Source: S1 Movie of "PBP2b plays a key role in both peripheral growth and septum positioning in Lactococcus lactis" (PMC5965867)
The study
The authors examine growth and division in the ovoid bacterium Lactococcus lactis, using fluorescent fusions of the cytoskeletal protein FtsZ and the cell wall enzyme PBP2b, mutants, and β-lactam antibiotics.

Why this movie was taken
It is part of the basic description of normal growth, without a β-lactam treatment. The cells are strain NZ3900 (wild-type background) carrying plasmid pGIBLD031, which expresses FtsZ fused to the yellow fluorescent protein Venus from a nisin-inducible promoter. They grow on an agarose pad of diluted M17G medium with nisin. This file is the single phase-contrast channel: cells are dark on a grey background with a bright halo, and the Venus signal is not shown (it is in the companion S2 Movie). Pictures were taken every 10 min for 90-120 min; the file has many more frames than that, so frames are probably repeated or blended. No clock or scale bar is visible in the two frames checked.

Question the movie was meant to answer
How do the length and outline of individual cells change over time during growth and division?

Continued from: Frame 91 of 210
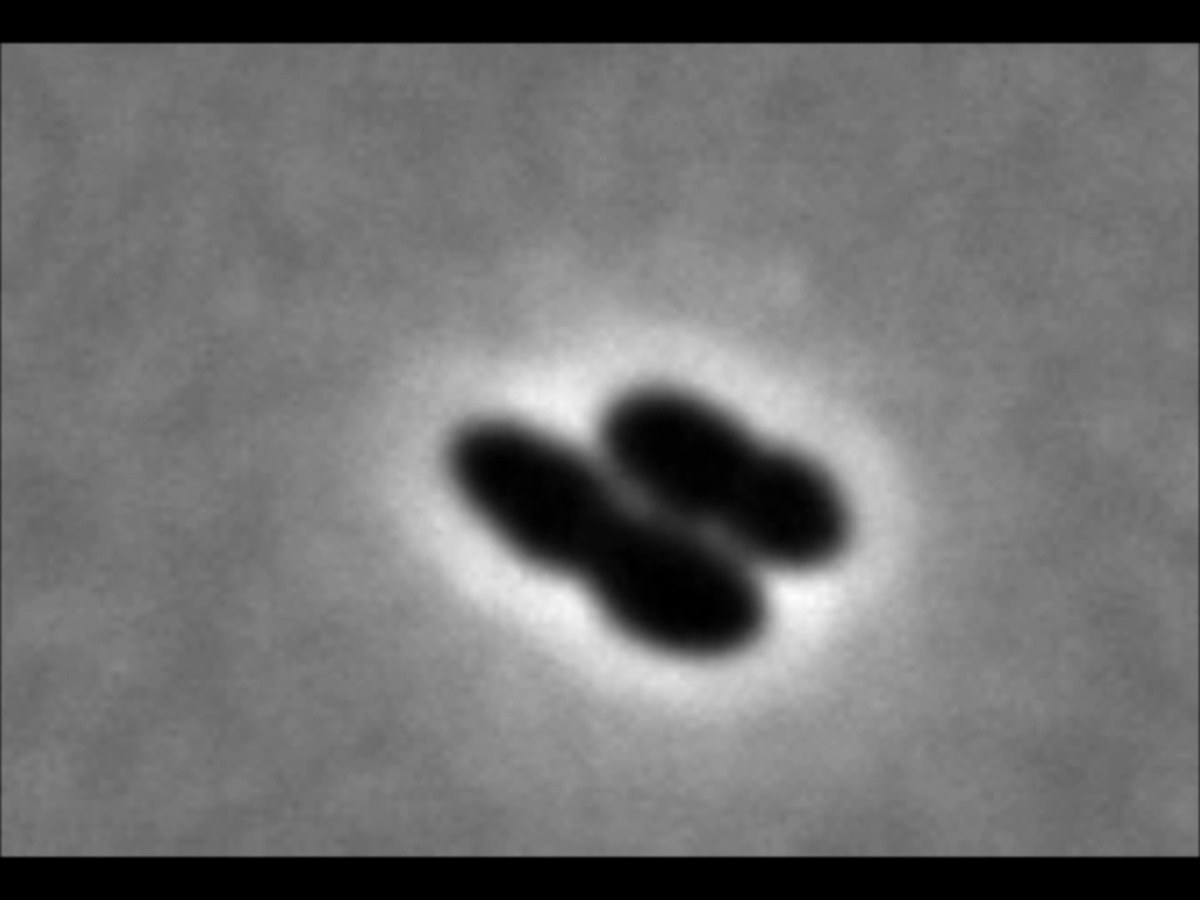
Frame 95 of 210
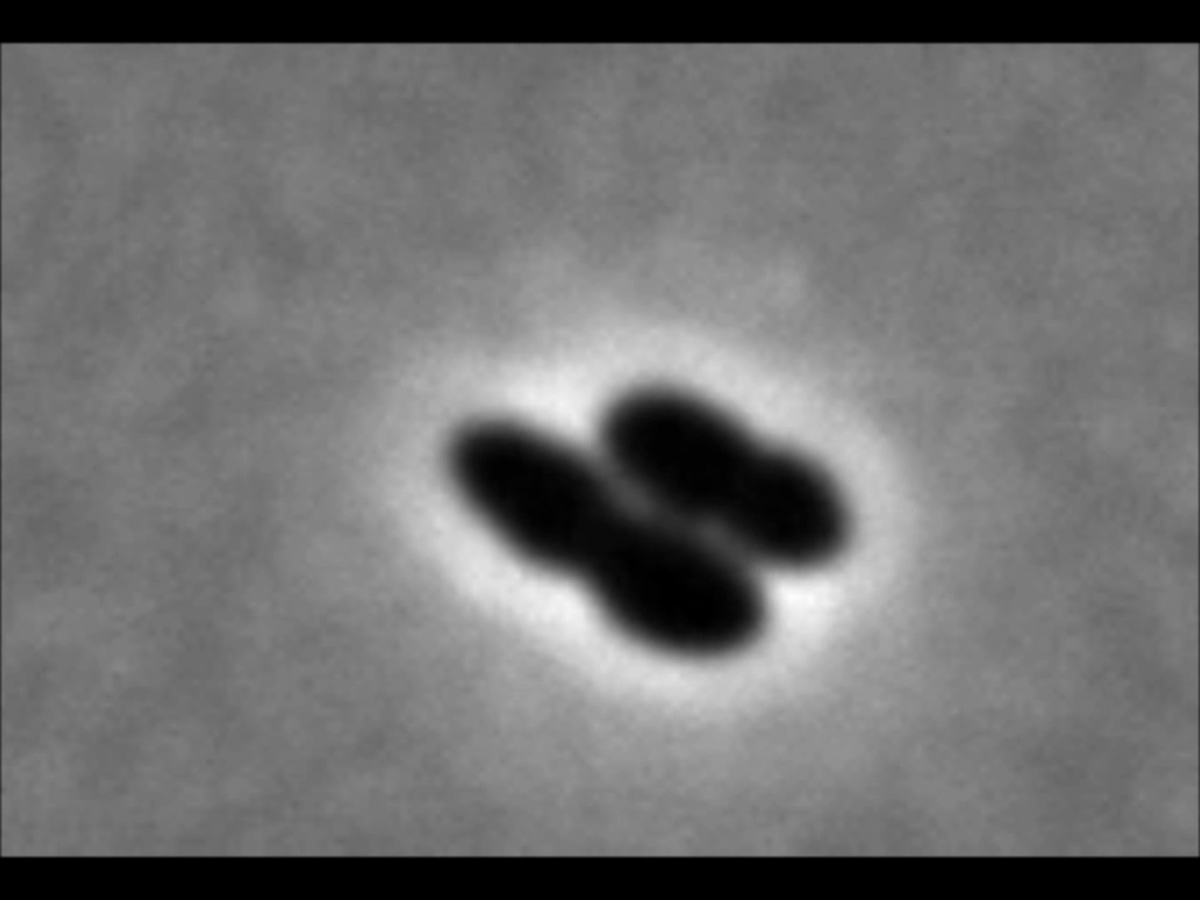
Neither sister visibly grows or constricts further over this interval: lengths, furrow depths and the contact between the cells all stay the same. As before, these frames are most likely repeats of one 10-min exposure, so the stillness does not mean that septal synthesis has stalled or that the furrows are stable at this depth.

The state they hold is mid-division in both cells. Each furrow runs across its cell's long axis, and because the sisters lie almost parallel, so do their two division planes, as expected for an ovococcus. Each pair of future daughters is still joined by a broad neck, so new poles have only begun to take shape. The longer cell's inner indentation is less certain than its outer one, since it lies in the narrow gap where the blurred edges of both cells overlap. Deeper necks in the next real exposure would show that septation is progressing.

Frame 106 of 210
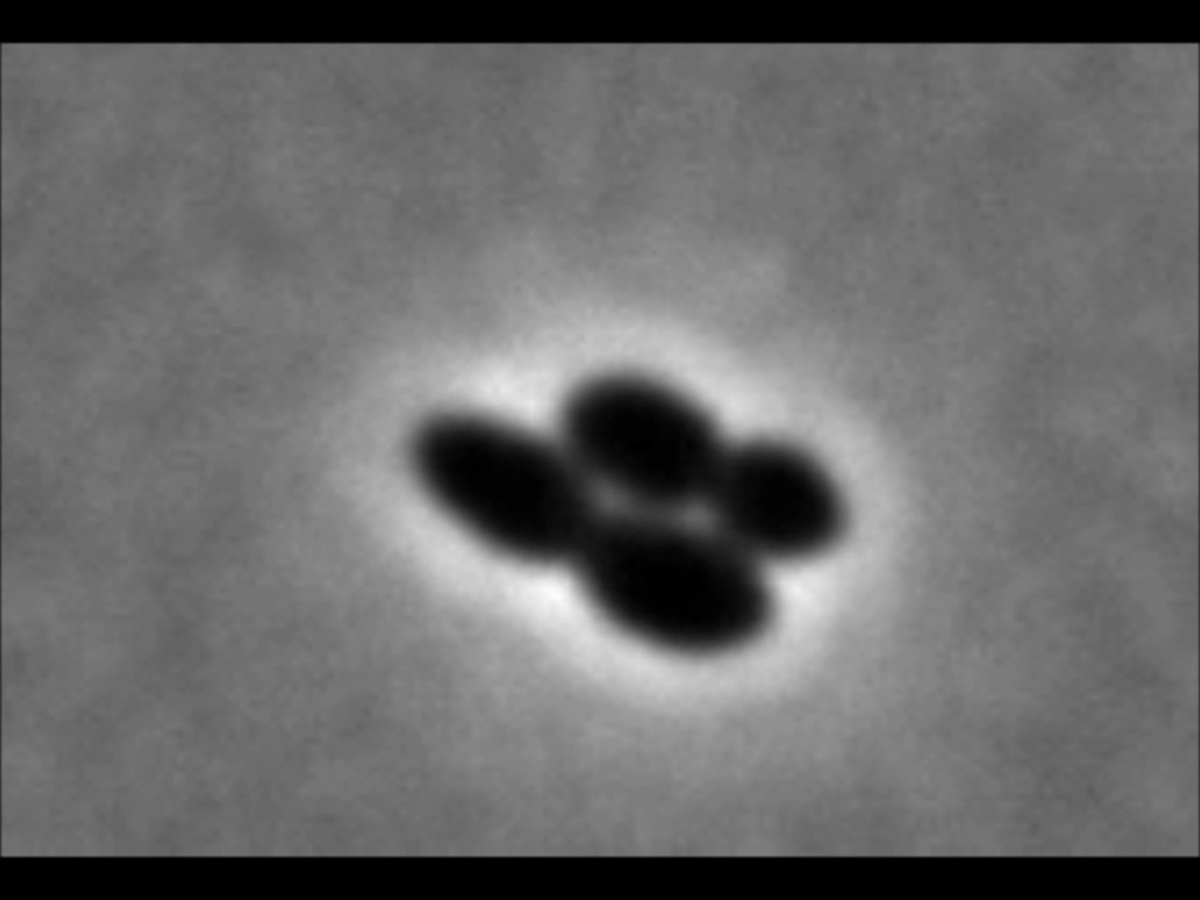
Both cells are finishing constriction, and four ovoid daughters now stand out, still touching pole to pole. The shorter sister changed most: its broad neck has become a thin, faint bridge, at least as narrow as the one in the longer cell. It therefore began constricting visibly later but has caught up, so the earlier picture of it simply lagging no longer holds. Septal synthesis has probably almost closed or closed the cross-walls, with hydrolases splitting them from the outside to shape new poles; phase contrast cannot tell whether the cytoplasms are separate.

Each dividing pair is also roughly 10% longer, so elongation continued into late constriction. The shorter sister's halves are clearly unequal, one ovoid and one smaller and rounder, which supports off-centre division and could create unequal sisters like the starting pair, although tilt may contribute. The longer cell's halves are more equal and now bend slightly at their junction, probably because growth and crowding push on a weakening joint.

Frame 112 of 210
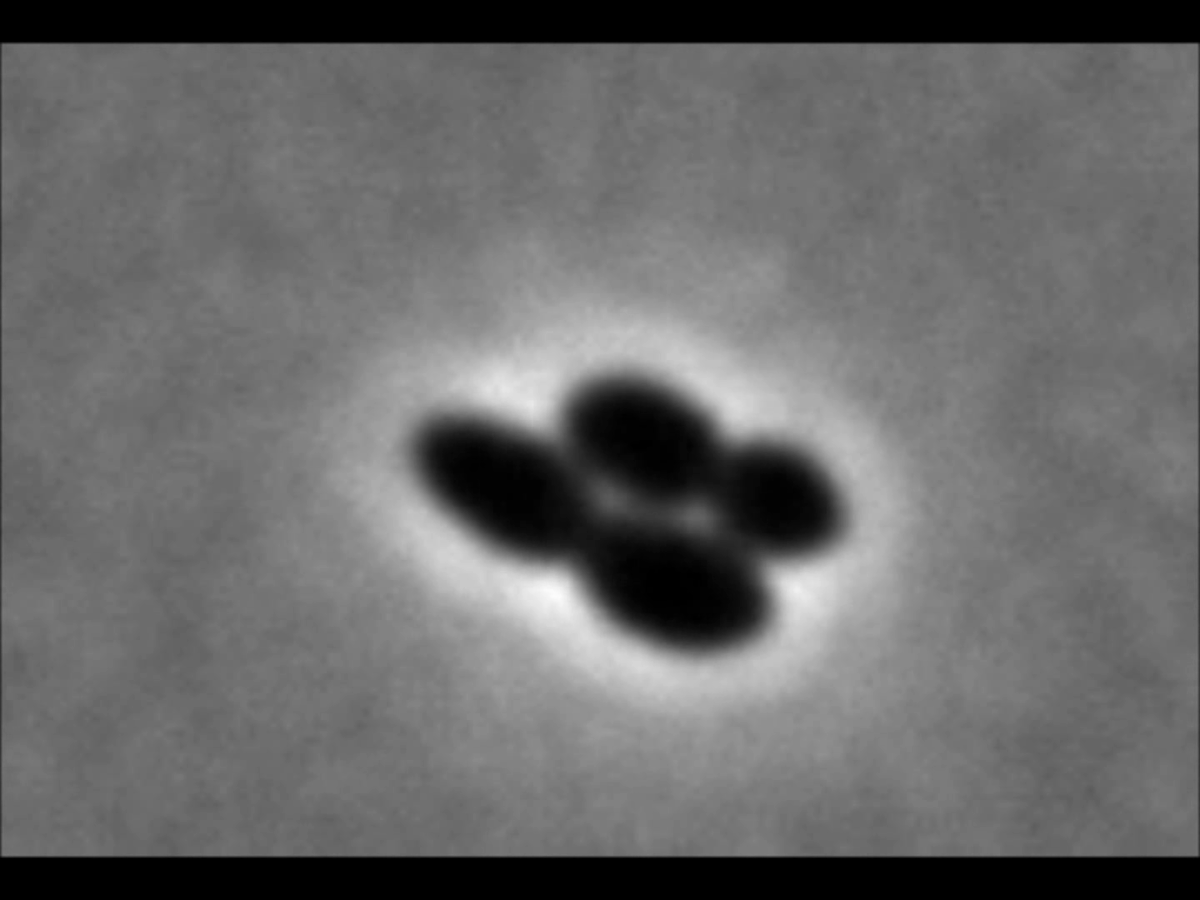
None of the four daughters visibly grows, moves or separates over this interval: their outlines, the thin bridges within each pair and the bend in the longer pair all stay the same. These frames are most likely repeats of one 10-min exposure, so the stillness shows neither a pause after division nor joints that are holding firm.

The daughters are held at the stage where the starting sisters began, joined pole to pole at a deep neck. If hydrolases go on splitting the shared wall, a joint should eventually give way and let its daughters pivot, as the first sisters did; the bend in the longer pair makes that joint a plausible first candidate, though its partners are also pressed against the neighbouring pair. The small, round daughter will be informative too: if it constricts later than its larger sister, birth size probably contributes to the timing differences seen in the first cycle.

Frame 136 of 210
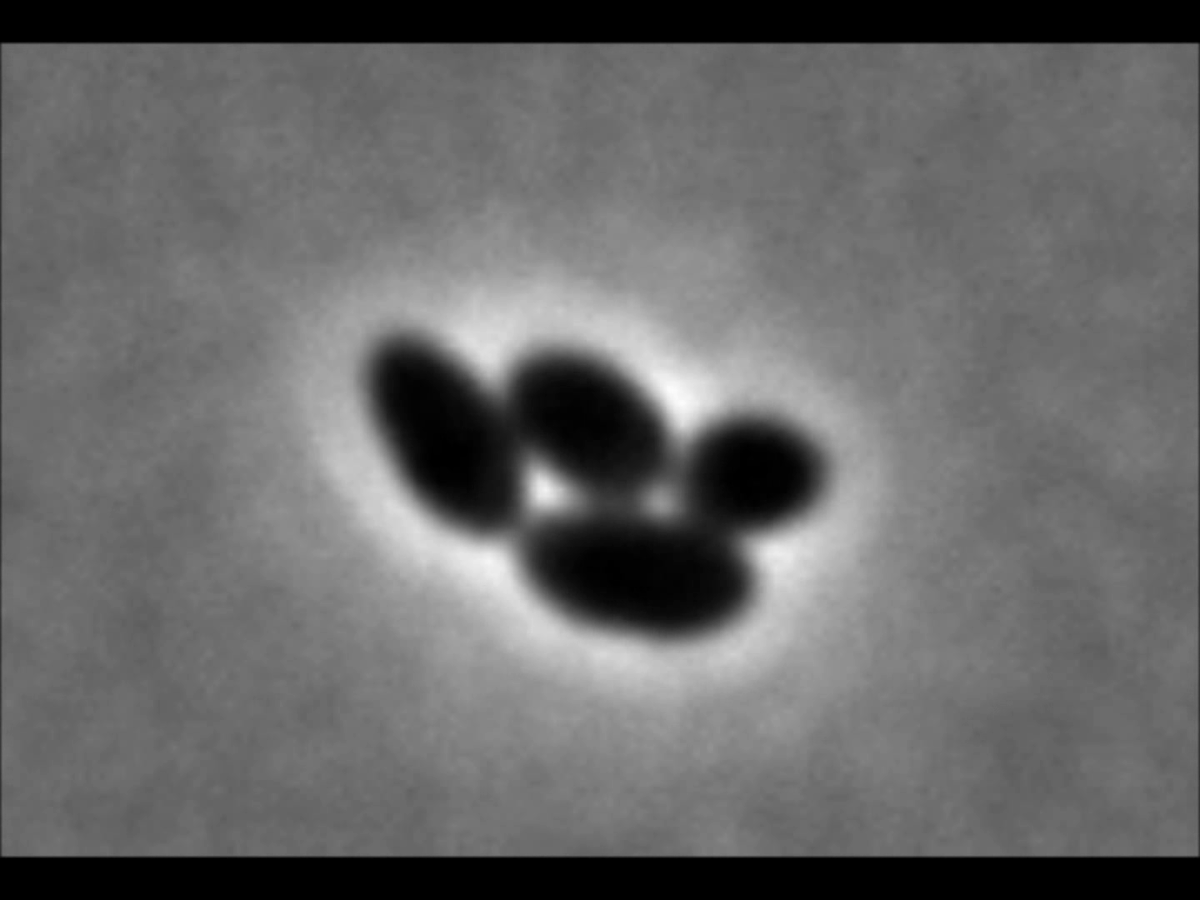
Both new joints are loosening, so the daughters can swing out of line, as the first sisters did. The junctions narrow first with little turning; in a later step the longer pair opens into a wide V of roughly 45°, its daughters still touching at one corner. That corner could be a remnant of unsplit wall acting as a hinge, or mere contact. The small, round daughter also turns, with a paler gap now between it and its sister. Hydrolases have probably split most of the wall at both sites, and elongation in a crowded cluster could supply the push. The bent joint did give way, as suggested, but the shorter pair's joint loosened too.

Elongation continues through separation: the longer pair's daughters gain roughly 10% in length over the two exposures without clear widening. The shorter pair's two daughters gain too little to resolve securely, because their ends at the old joint are blurred by neighbours. Tilt may affect these values too. None has a definite midcell notch, which fits early-cycle peripheral synthesis.

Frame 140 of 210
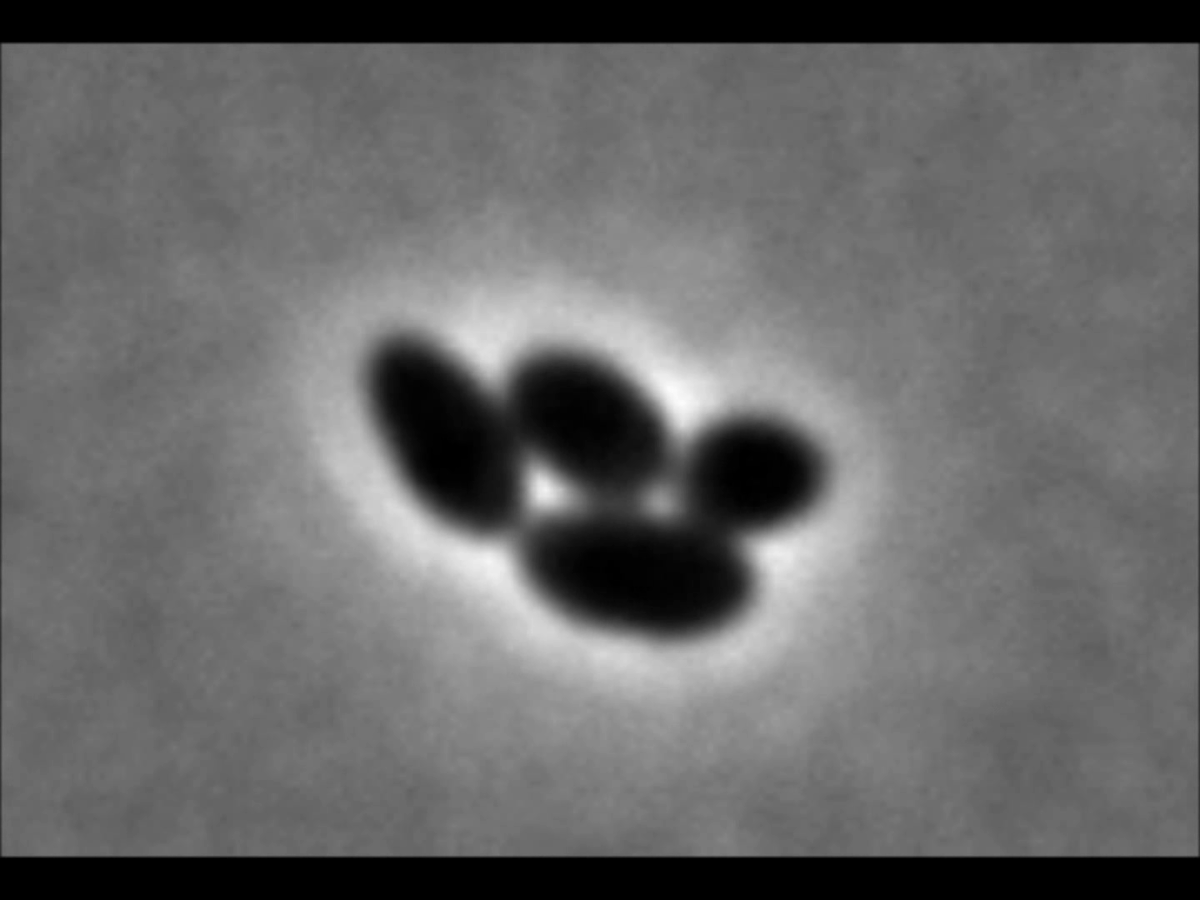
None of the four daughters visibly grows, turns or separates over this interval: outlines, gaps and contacts all stay the same. These frames are most likely repeats of one 10-min exposure, so they show neither a pause in wall synthesis nor joints that have stopped splitting.

The state they hold is a compact cluster instead of a straight chain, which fits division sites whose wall has been largely split. In other work, L. lactis lacking the autolysin AcmA forms long chains (PMC3738550), so hydrolase activity is a likely reason for the freedom seen here. The round daughter now rests more closely against a cell of the other pair than against its own sister, so contact no longer shows kinship. The outer flank of the longest daughter is slightly flattened near its middle, too faint to call a constriction; a notch there in the next real exposure would mark the start of its own division.

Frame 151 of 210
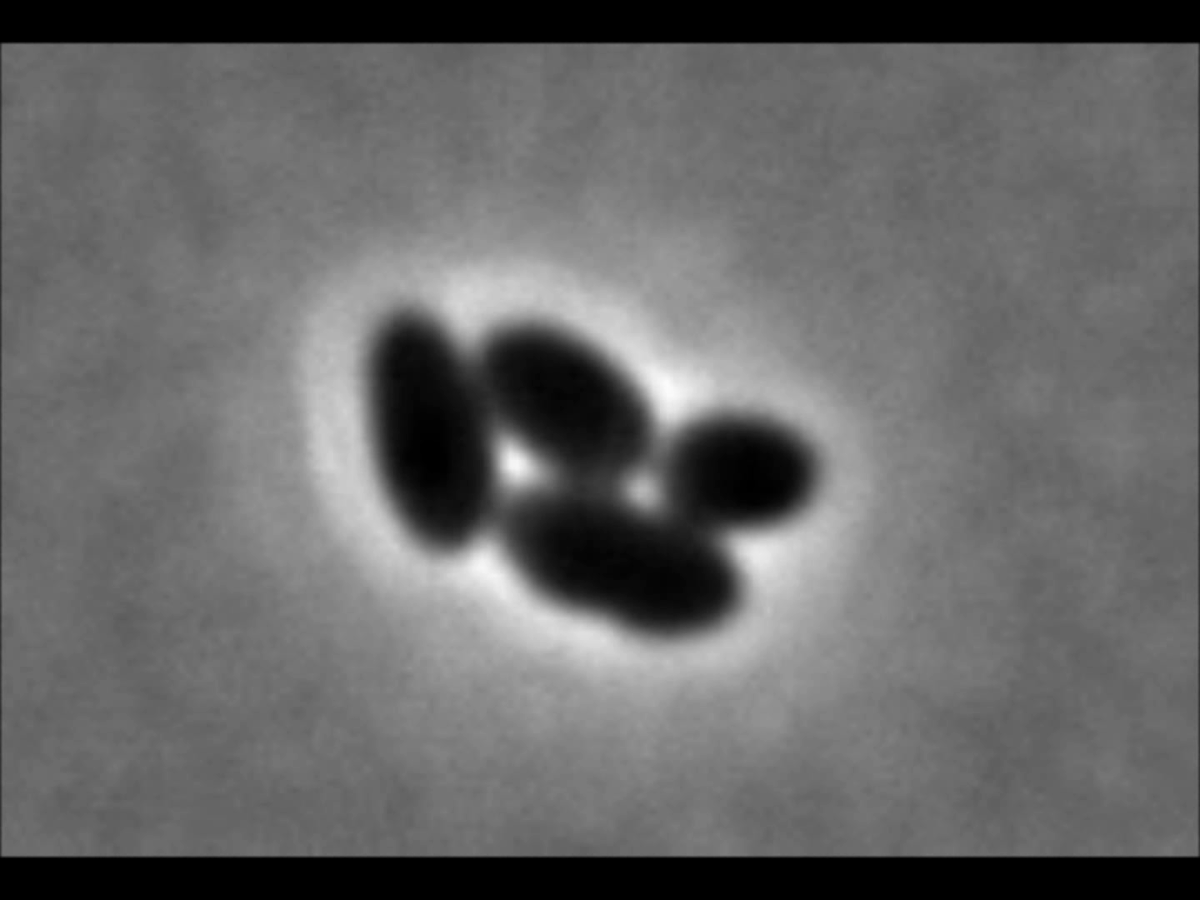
The longest daughter is starting its own division: the faint flattening on its outer flank has become a shallow notch near midcell, and the cell has lengthened by roughly 8%. Septal synthesis at the FtsZ-guided site is probably drawing the wall inward while peripheral synthesis still adds length, as in the first cycle. Its inner flank is obscured by neighbours, so slight bending remains possible.

The other three daughters also lengthen, by about 7–10%, with little widening and no definite notch. The small, round daughter is now visibly more ovoid, so its earlier lack of resolvable growth was not an arrest, though a change in tilt could contribute.

The V between the longer pair's daughters opens further, and one now reaches past the other's pole instead of meeting it at a shared corner. This makes a fixed wall hinge less likely; hydrolases have probably split most of that joint, with growth pressure turning the cells. The changes again arrive in one step, so their speed is hidden.

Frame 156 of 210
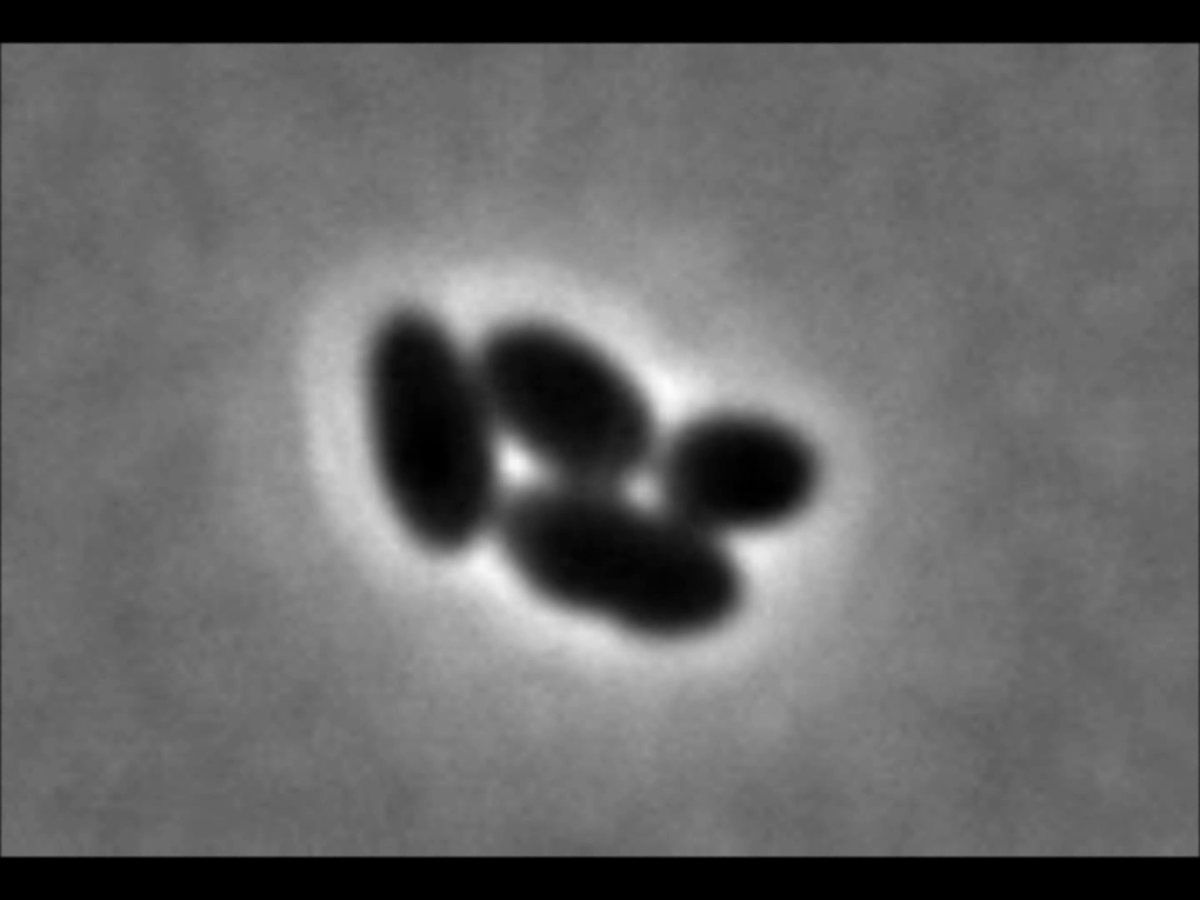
None of the four daughters visibly grows, constricts or turns over this interval: their outlines, contacts and the shallow notch in the longest daughter all stay the same. These frames are most likely repeats of one 10-min exposure, so they do not show that wall synthesis has paused or that the furrow has stalled.

The state they hold does allow a comparison. The notched daughter has a close neighbour in length, only about 3–5% shorter and of similar width, whose free flank is still smoothly convex. Visible constriction therefore does not simply follow length, although a difference this small could matter if onset depends on a sharp size threshold, and a shallow septal ingrowth in the neighbour would be too fine to resolve. The small daughter remains the shortest and is unnotched, consistent with birth size influencing timing but not yet a test of it. The next real exposure should show whether the neighbour constricts soon after.

